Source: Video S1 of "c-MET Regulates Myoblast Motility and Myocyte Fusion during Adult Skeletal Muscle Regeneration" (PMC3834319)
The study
The authors use tamoxifen-inducible Cre (Pax7-CreERT2) to inactivate c-Met in satellite cells, the stem cells of adult skeletal muscle, and compare these cells and their myoblast progeny with controls in injured muscle and in culture.

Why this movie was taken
It is the control half of a pair (control, mutant) from the live migration assay. Primary hind-limb myoblasts from control mice (Pax7-CreERT2/+; c-Met+/+; Rosa26-LacZ reporter) were plated on laminin in migration medium (DMEM, 10% serum). About 90% of cells in such cultures are marked myogenic cells; some are non-myogenic. Single panel, greyscale Hoffman modulation contrast, 10x objective, no fluorescent marker. The caption gives one frame every 4 min for 6 h; the file has 72 frames, fewer than that implies, so exact timing is uncertain. No clock or scale bar is visible. Whether HGF, the c-MET ligand, was added is not stated.

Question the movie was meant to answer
How do control myoblasts behave over several hours, in shape, cell-edge activity, path and speed?

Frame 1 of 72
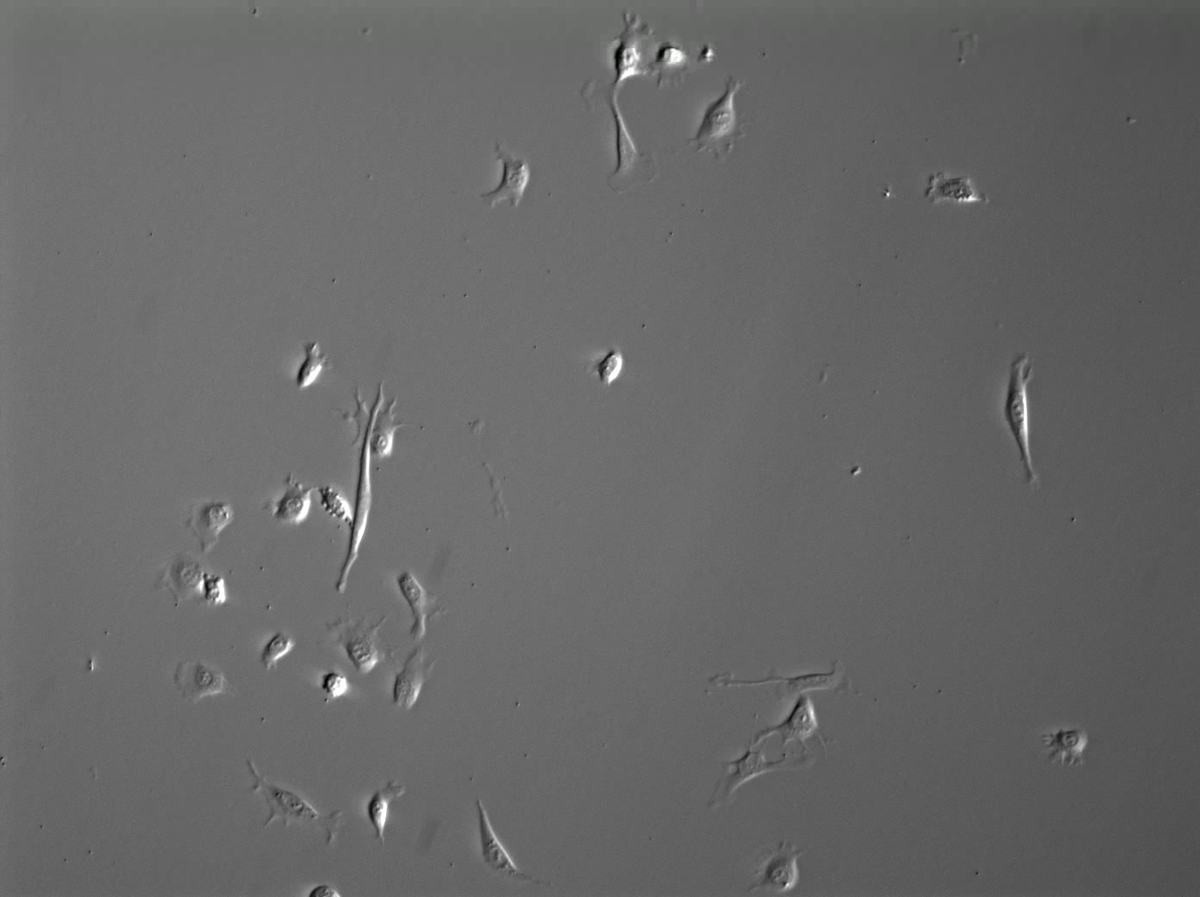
Myoblasts, the proliferating progeny of muscle satellite cells, are crawling cells that in injured muscle must reach one another and damaged fibres before they can fuse. On laminin, a major basal lamina protein, they grip through integrins (chiefly α7β1, from other work). Rac-driven actin polymerisation pushes the front out while Rho-driven myosin contraction pulls in the rear. HGF acting on c-MET can bias this machinery toward protrusion and motility. These controls keep c-Met, so the movie sets the baseline for edge activity, path and speed, although any contribution from HGF here is unknown.

The cells are attached but sparse, most with free laminin around them and a loose cluster on one side of the field. Many already look polarised: several extend a ragged, branched or fan-like margin from one side of a compact body, while others are spindles with thin tapered ends. A few are flat and well spread, with the nucleus and nucleoli visible. Small, bright, rounded cells are weakly spread, perhaps still attaching, nearing division or unhealthy; the coarsely granular ones are probably dying. The longest, smooth spindle may be a differentiating myocyte, and some flat cells may be non-myogenic, but shape alone cannot settle identity. One still shows polarity, not direction of travel.

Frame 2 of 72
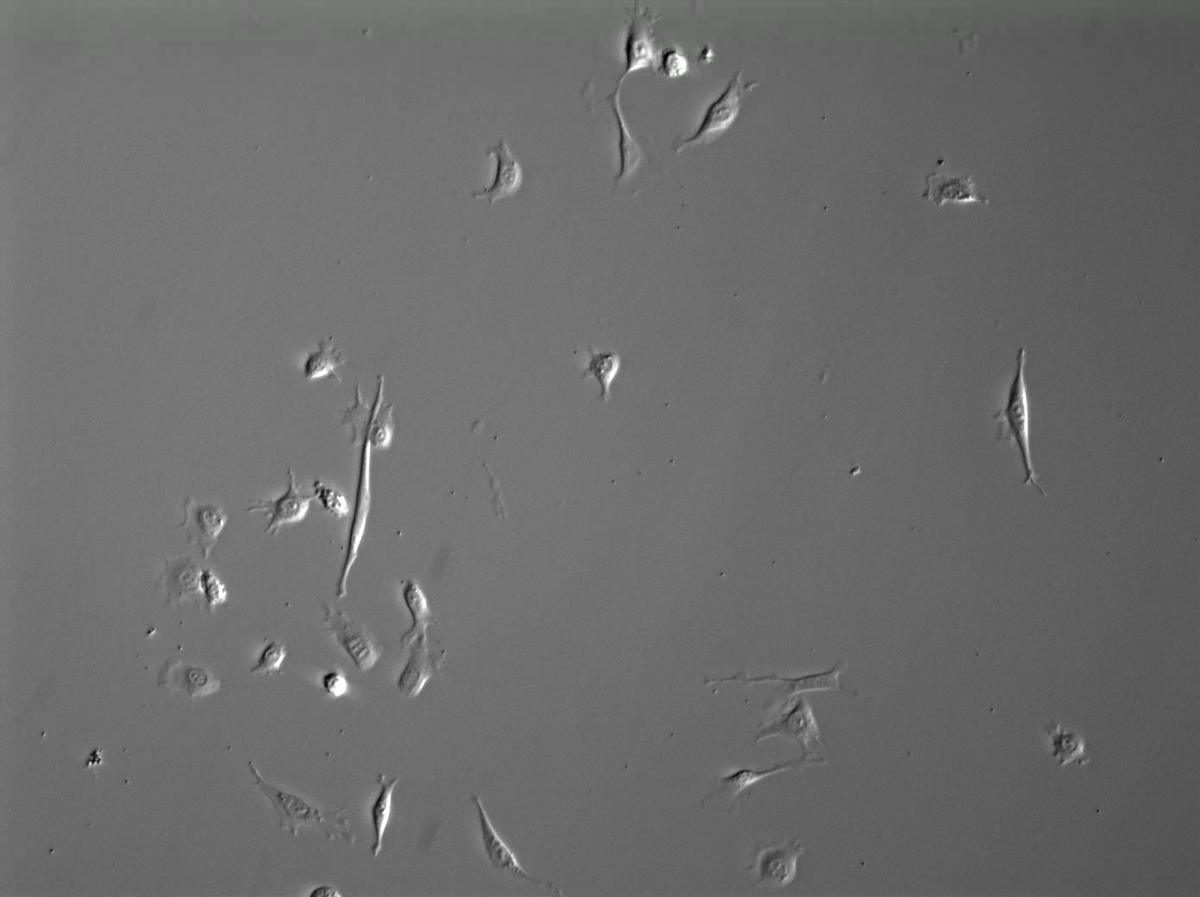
The myoblasts are remodelling their edges faster than they move their bodies: over roughly one nominal 4-5 min interval, protrusions appear, fork and collapse while most nuclei shift by much less than a cell length. That fits actin-driven probing, with few new adhesions yet holding against myosin pull. The cell beside the granular one puts out several thin processes on its free side, and the right-hand spindle gains a side protrusion and a forked tip. A lower spindle replaces its broad end with a thin taper, so fronts are not yet fixed.

Two compact cells that looked weakly spread now send out spikes and a tail, so they are viable and gaining grip; the brightest round cell in the cluster stays round. In the lower group, one cell has narrowed to a spindle with a long process toward its neighbour, probably by contracting. The longest smooth spindle hardly changes, consistent with a less motile, possibly differentiating cell.

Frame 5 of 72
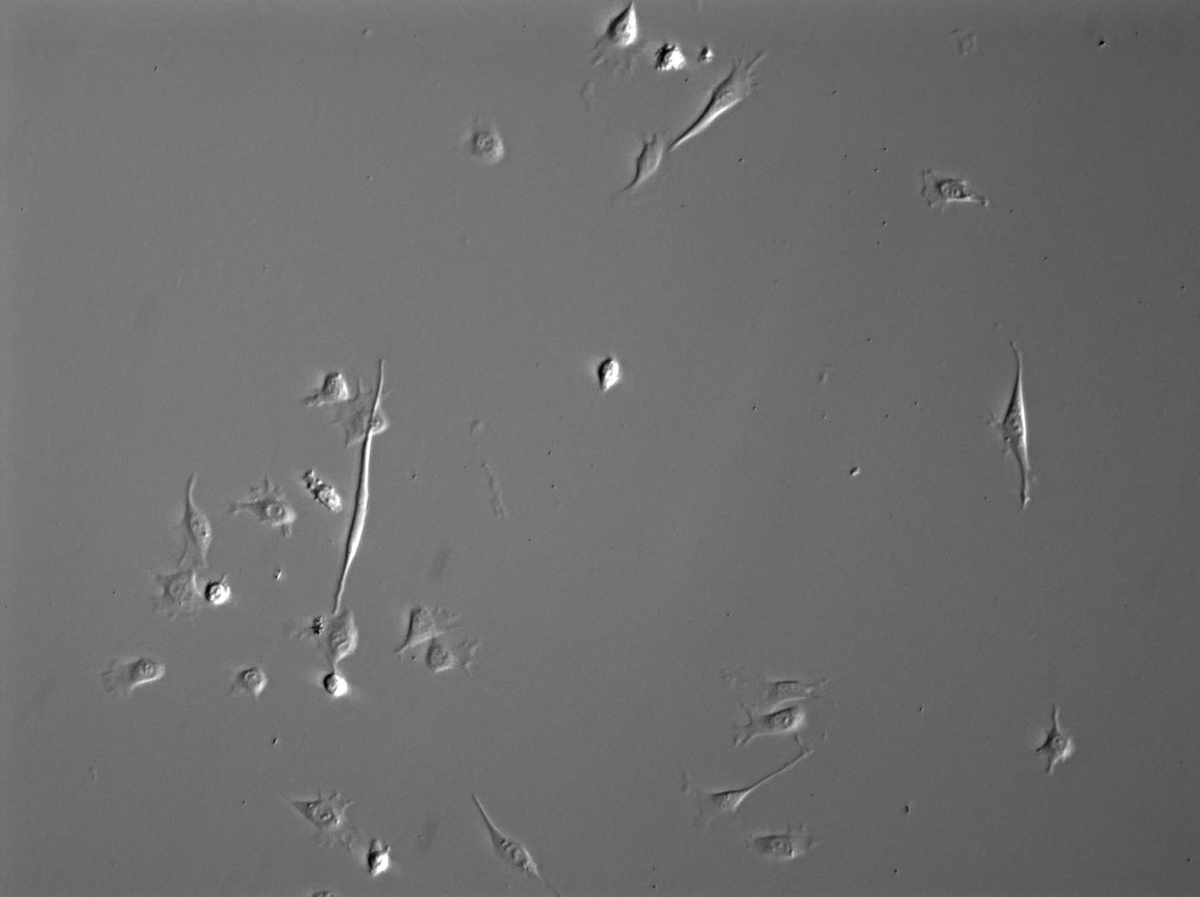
Several myoblasts now turn edge probing into net travel, as nuclei follow their fans within a nominal 12-15 min. The flat cell at the outer edge of the cluster is the clearest: its nucleus advances steadily behind a ragged fan, by most of a cell length. This fits actin pushing the front while new adhesions hold and myosin draws the body up.

Front and rear are not always coupled. The upper spindle and the lowest cell of the lower-right group each spread a branched front away from a long, still-anchored tail, so rear release probably limits their advance. The thin process between the two top cells is lost early, and the cells separate.

Other myoblasts contract: the central cell withdraws its spikes and tail and rounds up, so its earlier gain in grip was temporary, and a lower spindle collapses into a compact body. Weak adhesion, stress or division could explain either. The brightest round cell stays round, with no cleavage yet.

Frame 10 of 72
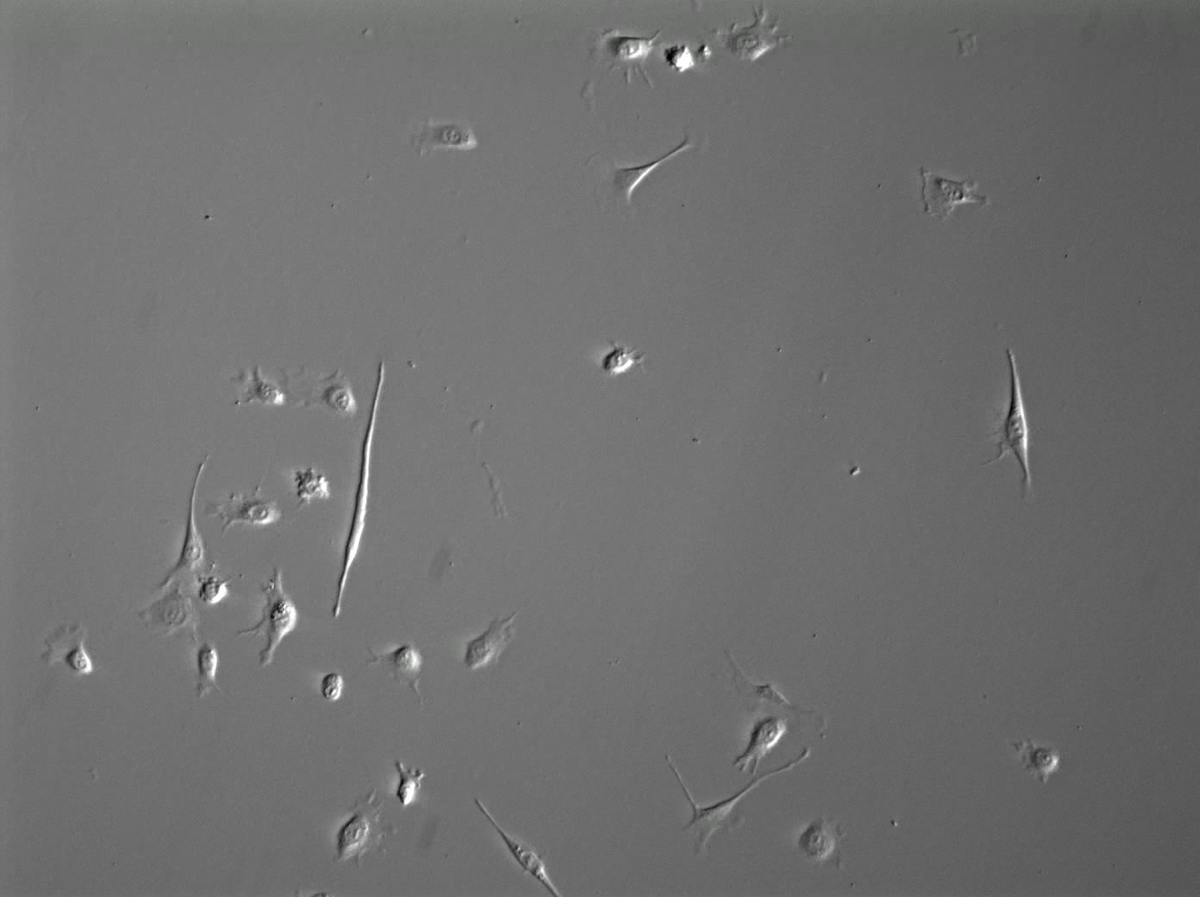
Myoblast travel now runs in cycles of spreading, rear release and new front choice. The upper spindle shows release: its long tail shortens, the body is drawn up, and a tailless cell then respreads beside the granular debris, which supports the idea that its rear had been limiting. The lower-right cell keeps its tail attached and adds a second long arm, so its front and rear pull in competing directions and its body gains little.

Rounding also proves reversible. The central cell extends spikes again, and the collapsed lower cell moves off as a spiky body; neither divides, so temporary adhesion loss or contraction now seems likelier.

The overlapping pair in the cluster separates, perhaps through contact inhibition of locomotion. The cell at the long spindle's lower tip spreads over a clump of granular debris that had recently drifted in and settled beside it, then crawls off with the clump on its back. The material therefore came from outside this cell; whether it is engulfed or just stuck is unclear. The outer flat cell continues outward, while the longest spindle stays nearly still.

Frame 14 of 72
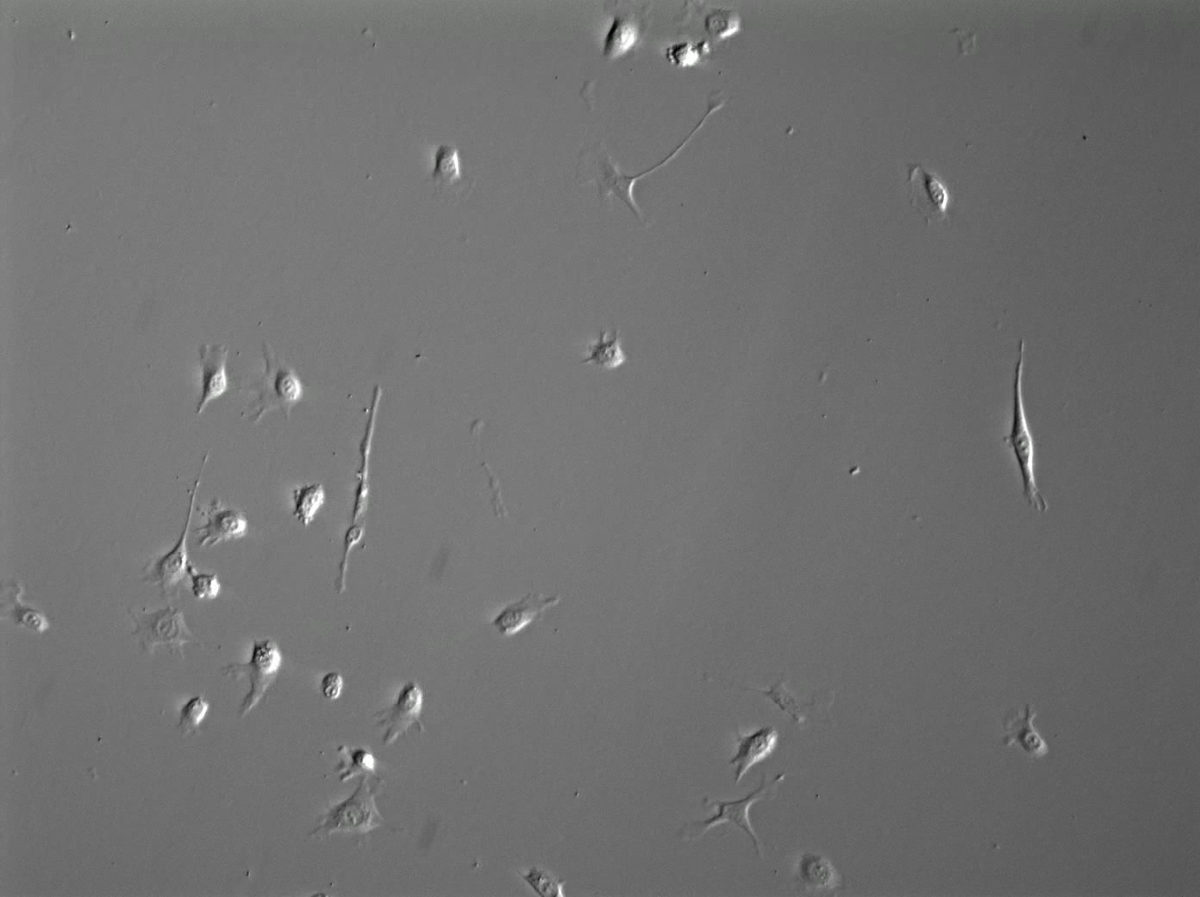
The myoblasts continue to turn competing protrusions into a single direction. The right-hand spindle loses its side protrusion, builds a small forked fan at its lower end, and its nucleus follows. The lower-right cell withdraws one of its two long arms and becomes a compact star, so myosin pull probably beat the weaker adhesions. The branched spindle below the top debris does the opposite, spreading a fan at one end while its far process lengthens.

In the cluster, one cell reaches the neighbouring spindle with long processes, then pulls them back after brief contact, a stronger case for contact inhibition. The debris-bearing cell moves away behind its fan with the material still at its rear.

The longest spindle flattens, shortens and becomes beaded, exposing a nucleus. Loss of cortical tension or early damage could explain this, so its stillness was not stable differentiation by default. The granular cell I called probably dying extends lobes and shifts, so it may be alive and debris-coated, though blebbing remains possible.

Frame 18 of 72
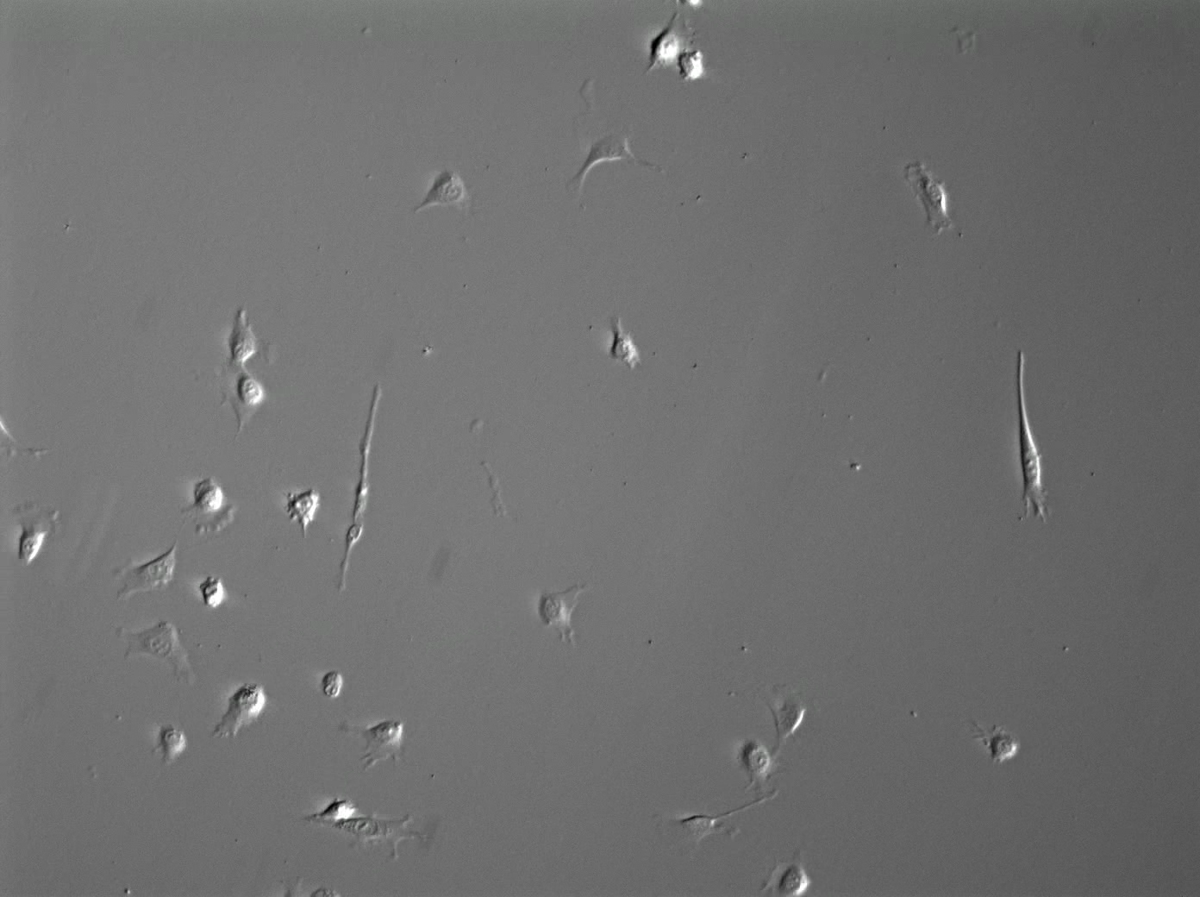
The myoblasts show rear release here as a gradual process that does not guarantee travel. The cluster spindle draws in its long tail over several frames and ends compact and flat, yet its body shifts only slightly toward its ragged fan. The branched spindle below the top debris likewise loses its far process and bends into an arc. Adhesions at the tips probably yielded to myosin tension.

Fronts also turn. The neighbour of the cluster spindle swings its fan from one side of its nucleus to the other with little net gain, whereas the cell at the field's left edge curves onto a new heading behind its fan. The right-hand spindle keeps its direction: its fan widens, its nucleus moves toward it, and the tail still holds.

Contact does not reliably repel: the cluster's upper pair converges and touches, and a small bright cell overlaps a flat one, so my case for contact inhibition was too strong. No fusion is evident. The longest spindle stays beaded and still, without further breakdown.

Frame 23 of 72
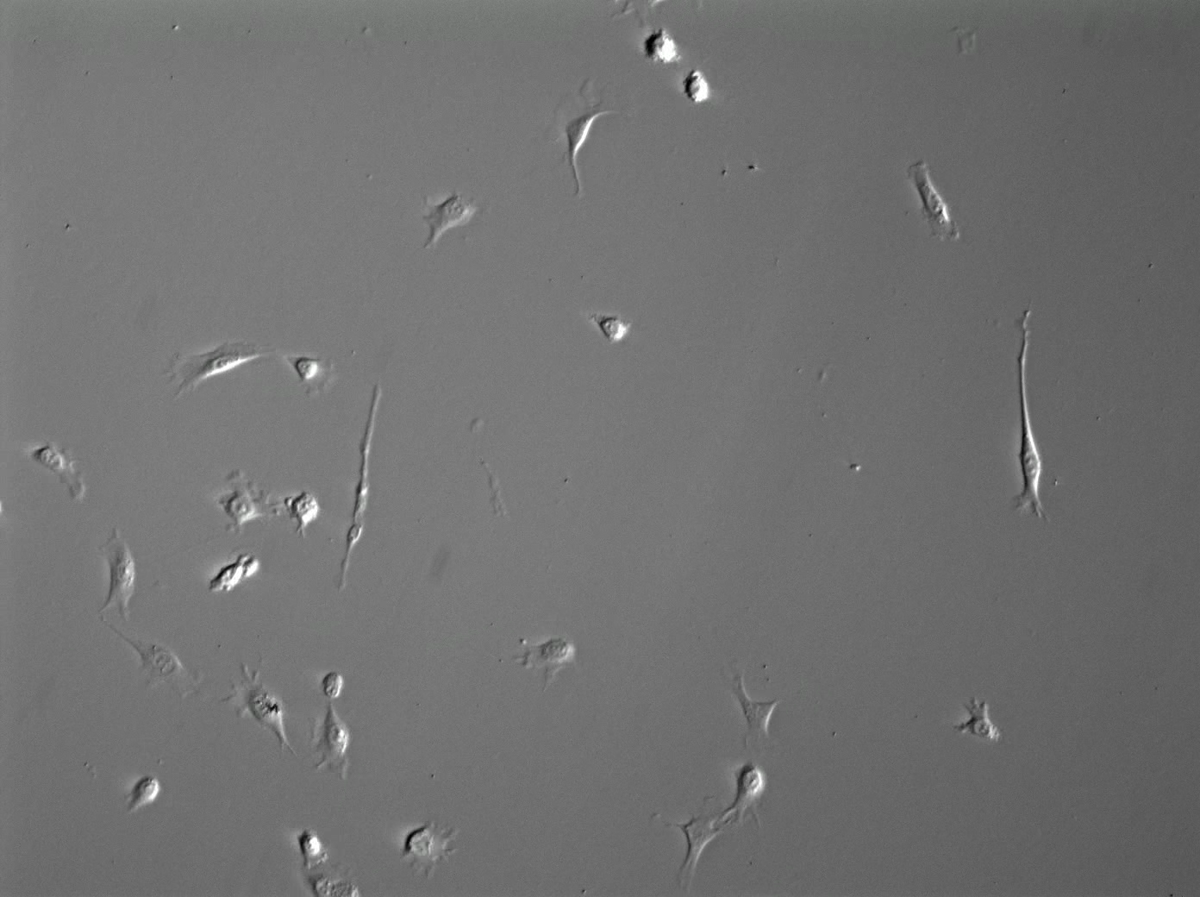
The myoblasts repeatedly rebuild polarity, and contact slows their dispersal without stopping it. The cluster's upper pair slides past each other while touching, then separates: one stretches into a spindle, the other crawls toward the longest, still motionless spindle. Contact was therefore transient, with no sign of fusion.

The debris-bearing cell rounds, spreads spikes all round, then becomes a spindle with the material still over its body. Actin probably re-explores the laminin before one axis wins. Higher in the cluster, the neighbour of the former cluster spindle swings its fan toward the granular cell and its nucleus follows, so turning can yield travel.

The right-hand spindle's advance stalls while its supposed tail lengthens into a knobbed tip, stretching the cell by about a third; I was wrong to treat that end as only an anchored rear.

The small bright cluster cell becomes two-lobed: at first two bodies lie end to end, then a small spindle cell lies beside a coarse granular body and overlaps it again. No smooth mitotic sphere came first, so debris or a dying neighbour stuck to a living cell fits better than division. At the edge one cell leaves and another enters, so tracks there are incomplete.

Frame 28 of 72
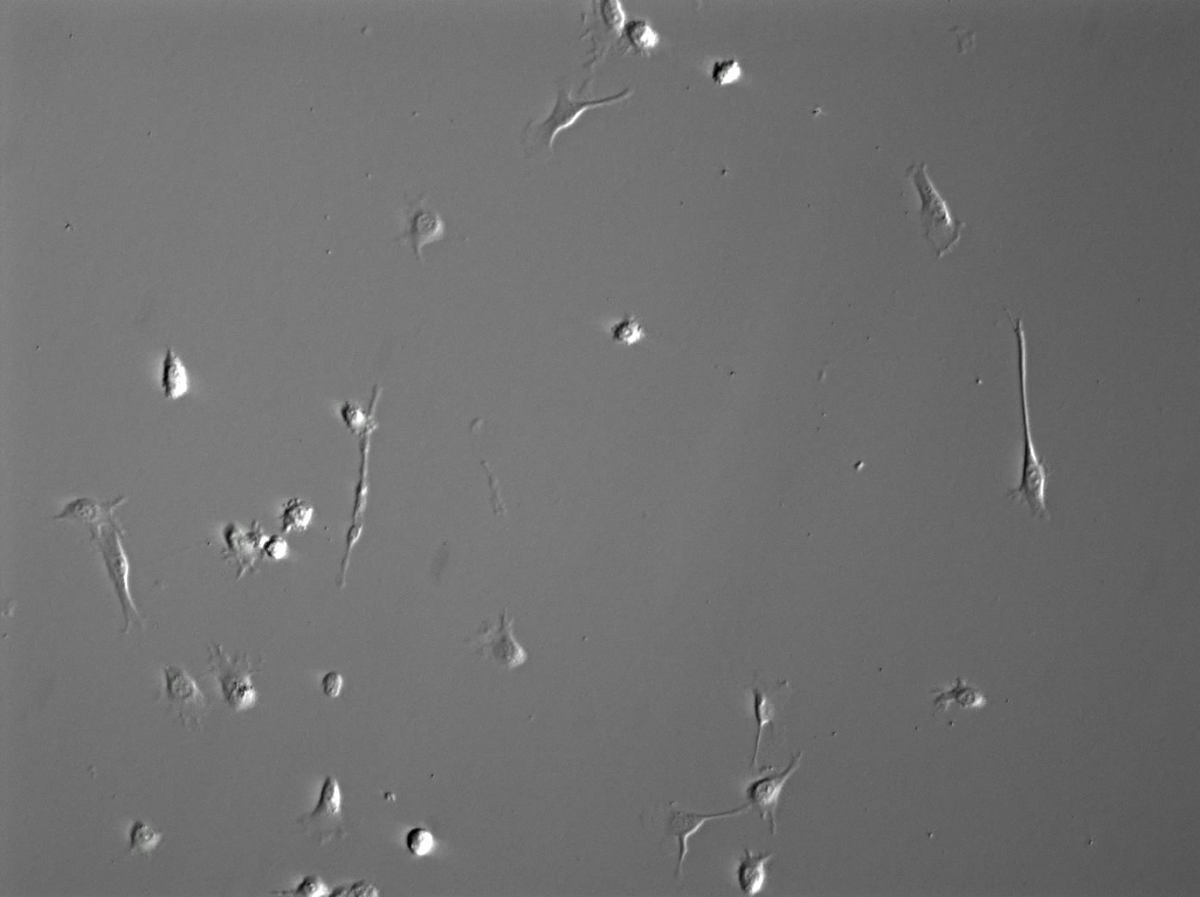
The myoblasts are switching quickly between stretched and contracted states, and compact cells can still travel. In the cluster's upper pair, the spindle collapses into a bright, compact body within a frame or two, as expected when myosin tension pulls adhesions loose. Its former partner stays small yet crawls to the longest spindle and touches it; that spindle does not visibly respond.

The small bright cluster cell crawls in between two neighbours and contracts from a short spindle into a smooth sphere, with the granular body still stuck against it. Cell and granular body keep their unequal sizes and textures, which again argues against a division. Below them, one myoblast leaves a small, immobile oval cell, its body following a broad leading fan: clear front-rear coupling.

The debris-bearing cell and its neighbour retract their tails side by side. At the left, two cells meet and stay in contact over several frames, with no evident fusion. The spiky bottom cell elongates, then becomes a bright sphere; mitotic rounding or detachment is possible, but no cleavage is visible.

